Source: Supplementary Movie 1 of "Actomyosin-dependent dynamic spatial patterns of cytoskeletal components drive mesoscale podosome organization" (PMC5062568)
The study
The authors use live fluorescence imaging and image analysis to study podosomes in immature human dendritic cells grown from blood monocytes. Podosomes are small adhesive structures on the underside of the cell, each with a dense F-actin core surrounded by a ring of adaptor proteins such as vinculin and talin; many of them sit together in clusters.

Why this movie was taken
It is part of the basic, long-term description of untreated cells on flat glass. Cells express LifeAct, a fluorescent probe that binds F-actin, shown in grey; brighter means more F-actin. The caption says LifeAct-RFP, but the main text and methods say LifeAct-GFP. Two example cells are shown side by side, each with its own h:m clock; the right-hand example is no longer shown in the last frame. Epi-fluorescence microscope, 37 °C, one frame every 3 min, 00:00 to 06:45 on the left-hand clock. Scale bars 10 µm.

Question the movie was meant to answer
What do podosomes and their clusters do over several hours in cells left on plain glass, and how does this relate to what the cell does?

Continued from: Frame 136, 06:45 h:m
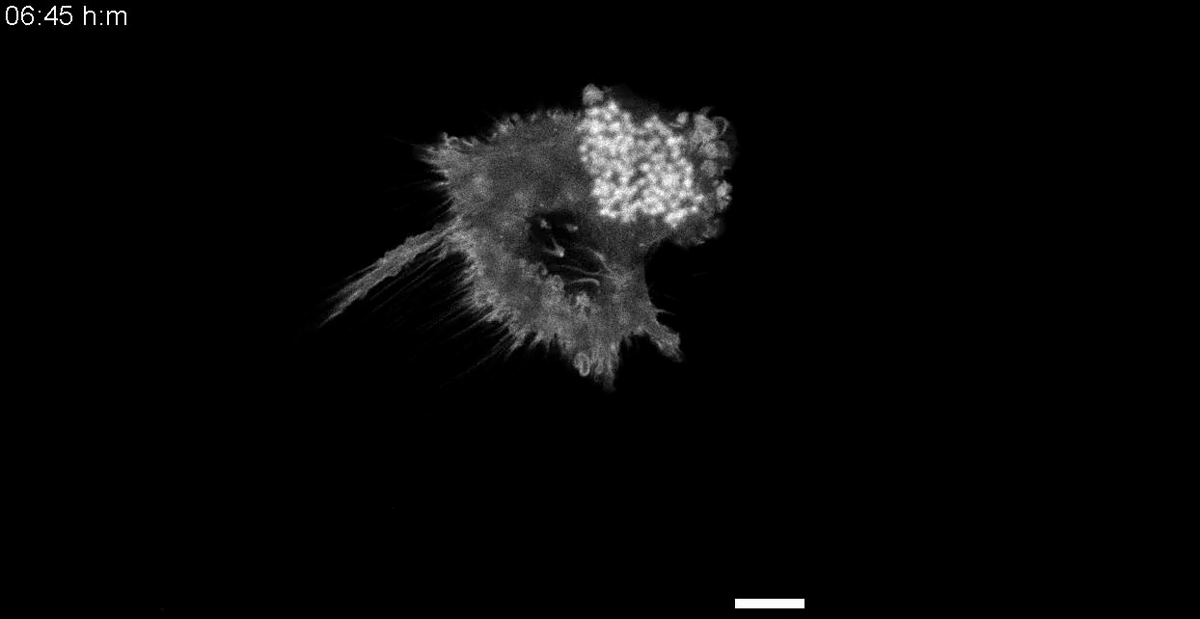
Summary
Dendritic cells grip and probe the substrate with podosomes, whose F-actin cores turn over in about 3 min in other work (PMC4179490), so clusters can form, travel and vanish. The left cell began with several clusters (00:00). It opened a body cluster into an outward-moving ring that lined the advancing margin (00:51-01:15), then split it behind separate lobes (01:30). It emptied its arms, shifted podosomes between sides (02:03-04:03), held three clusters by 04:57, and ended with one at a single front (05:33-06:45) while its rear shrank to thin tails, probably under actomyosin tension. Its spread area rose from about 1,700 to 2,700 µm² by 01:45, then fell to about 1,400 µm².

The right cell, on its own clock, went from almost no podosomes to dozens by 00:30. Its lower clusters repeatedly collapsed and regrew until lost by 04:50. A process-base cluster was continually remodelled until the last podosomes disappeared by 08:20. The repeated hollowing, collapse and regrowth suggest excitable actin assembly with delayed inhibition, but no regulator was imaged.

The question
The movie answers this partly. It clearly shows that clusters on plain glass are not fixed: they form, merge, split, hollow, relocate and dissolve within minutes to tens of minutes, although podosome-rich regions can last hours (00:00, 01:30, 02:51, 04:30, 06:45). Podosomes often back advancing margins (01:30, 02:51, 06:45), fitting a proposed role in stabilizing the leading edge of dendritic cells (PMC1885947), while many core-free margins turn spiky or retract; at 02:39-02:51 core loss came minutes before the edge caved in. The coupling is loose: clusters also sit under the body (04:30), ruffles preceded cluster growth near 06:09-06:18, one retraction lagged core loss by nearly 50 min, and the right cell stayed spread without podosomes. Cause, individual-core turnover and generality remain unresolved with two cells and minutes-long sampling.

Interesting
1. Clusters often seem to trade podosomes. The left body cluster vanished by 05:33 as the outer one grew from 11 to 20 µm. In the right cell, podosome areas of the process-base and lower regions changed in opposite directions between frames (02:50-04:40 on its clock, correlation about -0.7), so their total fluctuated much less than the parts. Clusters may share a limited pool of actin or its regulators, or signalling may shift. Confidence is moderate for the exchange and low for the cause: the left cell's clusters show it only weakly from frame to frame, and they grew together near 04:12. Test: count cores across many cells and locally disrupt one cluster.

2. Clusters hollow into expanding rings (00:51-01:15; 03:57-04:03), and some vacated areas recover within 5-15 min. Others took about 45 min (right cell's lateral patch) or never recovered (its lower region after 04:50). This suggests excitable waves with local inhibition whose length depends on place. Confidence is moderate: cores might slide, although short core lifetimes make that a less likely main cause. Test: fast TIRF core tracking with Cdc42 and Arp2/3 reporters, then optogenetic Cdc42 pulses.

3. Short, curved F-actin structures lie near marginal podosomes (01:30, 02:51) and disappeared with nearby groups (02:33, 03:48). They may be membrane folds or ruffles sharing a local signal with podosomes. Confidence is moderate for the association, low for identity. Test: membrane and endocytic markers in TIRF, correlative electron microscopy, and local Rac or Arp2/3 inhibition.

